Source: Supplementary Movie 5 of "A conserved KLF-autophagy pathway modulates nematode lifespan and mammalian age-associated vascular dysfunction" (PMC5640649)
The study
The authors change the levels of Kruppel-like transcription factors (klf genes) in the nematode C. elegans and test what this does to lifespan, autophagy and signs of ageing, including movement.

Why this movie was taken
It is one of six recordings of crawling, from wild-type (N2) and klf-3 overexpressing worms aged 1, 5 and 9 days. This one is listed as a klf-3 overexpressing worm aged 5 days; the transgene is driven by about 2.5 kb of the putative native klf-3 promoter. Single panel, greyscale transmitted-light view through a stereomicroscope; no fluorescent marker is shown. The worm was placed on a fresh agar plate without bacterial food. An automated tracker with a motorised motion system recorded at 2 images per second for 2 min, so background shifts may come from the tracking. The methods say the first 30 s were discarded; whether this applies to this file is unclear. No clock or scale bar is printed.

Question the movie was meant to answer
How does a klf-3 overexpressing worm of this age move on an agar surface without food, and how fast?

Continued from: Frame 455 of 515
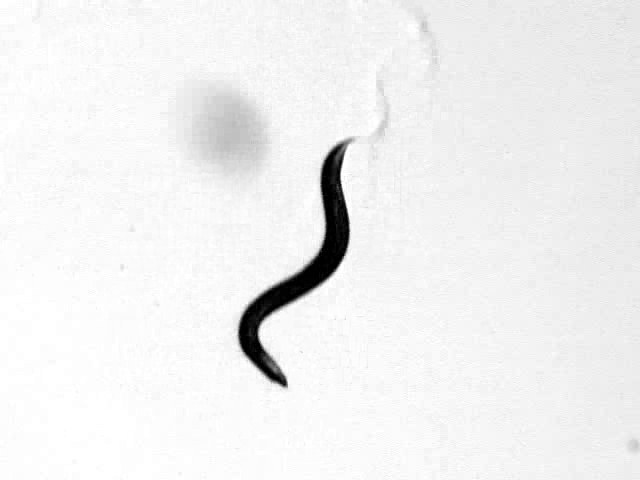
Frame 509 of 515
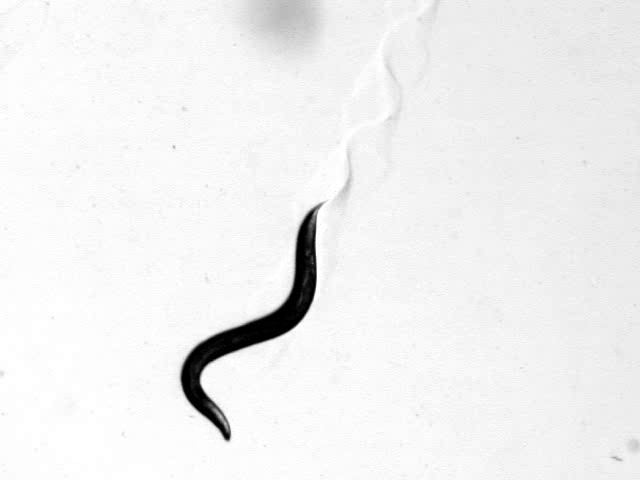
The worm sustains its forward run through two more full cycles without a pause, reversal or turn. It ends in nearly its starting posture, having gained just over 60% of its body length against the plate. That averages about 27 frames and nearly a third of a length per cycle, close to the last cycle, so drive has not faded.

The first cycle is shorter and its new neck bend stays shallow; the second takes longer as the head swings wider and builds a deeper hook. If head muscles reverse at a sensed bend, delayed switching by SMD or RMD neurons could explain both, but this is a guess. The original neck bend slides back about a quarter of body length on its way to the tail, whereas the new deep hook has barely slipped so far.

Near the movie's end, this day-5 worm still coordinates nerve and muscle well. Whether klf-3 is responsible needs the wild-type recordings, and speed needs reliable frame timing and scale.

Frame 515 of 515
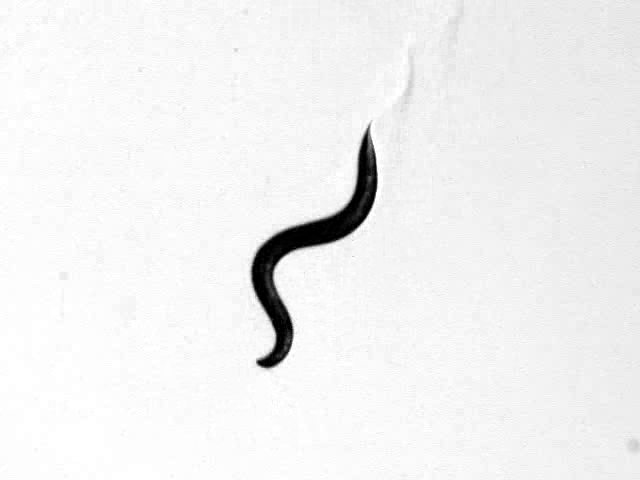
The worm is still running forward as the recording ends, again handing the head bend to the opposite side. The nose straightens, crosses the midline and curls without a hold, leaving a fresh bend at the pharynx while the neck hook keeps its original side. Head and neck muscles must therefore contract on opposite sides, so the wide swing in the last note delayed the switch without disrupting it.

Allowing for tracker recentring, the tail gains about 7% of body length in six frames, matching the recent pace. The deep hook now slips slightly backward and inward, so its firm hold was again temporary.

Over the movie, this day-5 worm mostly crawls forward, with one reversal and omega turn and one pause. It gains roughly 30–40% of its length per cycle, with no late slowing. Slip, not failing rhythm, appears to be the main visible cost; any klf-3 benefit still depends on the age-matched wild-type comparison.

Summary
The worm crawls by passing alternating dorsoventral bends along its body-wall muscle, with wet agar turning them into thrust. From other work, B-type motor neurons and stretch feedback carry the forward wave, and A-type motor neurons carry the backward one. Times are frame numbers, because no clock is printed and 515 frames do not fit 2 images per second for 2 min.

From frame 1 to about 175, it runs forward, taking about 28 frames per bending cycle in the steady stretch. It abandons a head bend by 175 and at once reverses, with bends travelling tail to head, backing about 1.3 body lengths along its path by about 239. It then folds head onto trunk in an omega turn and leaves on a new heading by 287. It runs forward with about 32 frames per cycle by 343. Its trunk pauses for roughly the first half of 349–405 while its head keeps swinging, and it then crawls forward to 515 at about 25–28 frames per cycle. Bends often slip over the agar throughout.

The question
The movie answers how this worm moves clearly, but how fast only partly. It mostly crawls forward in regular waves (1–175, 295–349, 405–515), with one reversal (about 175–239), one omega turn (by 287) and one pause (349–405), a pattern consistent with search without food.

It gains about 30–40% of its length per cycle, a net 0.011–0.014 body lengths per frame, without late slowing. That would be roughly 0.05–0.06 body lengths per second if the file spans 2 min, or about half that at 2 images per second. Absolute speed needs a scale and reliable timing. In the paper's clip of a day-5 wild-type worm, forward pace along the body is similar per frame, but that worm bends more deeply and repeatedly folds on itself, so it holds a straight course less. One worm of each kind cannot show a klf-3 effect.

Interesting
First, bends often slide backward over the agar by up to a quarter of body length, while the deep hook of the reversal and the omega loop barely slip. There the worm moves about one and a half times as fast along its path (175–239, and the first half of the exit from the fold). Crawling speed may therefore partly reflect traction, not just nerve and muscle health, although stronger drive could also contribute. I am fairly sure of the slip, less of its cause. Measure slip per bend across genotypes and ages on agar of different stiffness and wetness.

Second, the head sometimes holds a bend and then flips (115–137, 405–429), but elsewhere crosses smoothly (137–143, 509–515). Head bending may switch at a sensed threshold (a model supported in PMC8560089), smoothed by mechanics. I am confident of the variation, unsure of the mechanism. Image calcium in SMD and RMD with head curvature, and silence them.

Third, the trunk stops, with only a tiny backward slide, while the head keeps swinging; the run resumes when one head bend is passed to the trunk (349–405). Forward drive to the trunk may have dropped while head circuits stayed active. RIS can stop worms with posture held, but activating it also slows head motor neurons (PMC6736843), so it fits only partly. The event is clear but single. Image RIS, AVB and head motor neurons during many pauses, and ablate RIS.

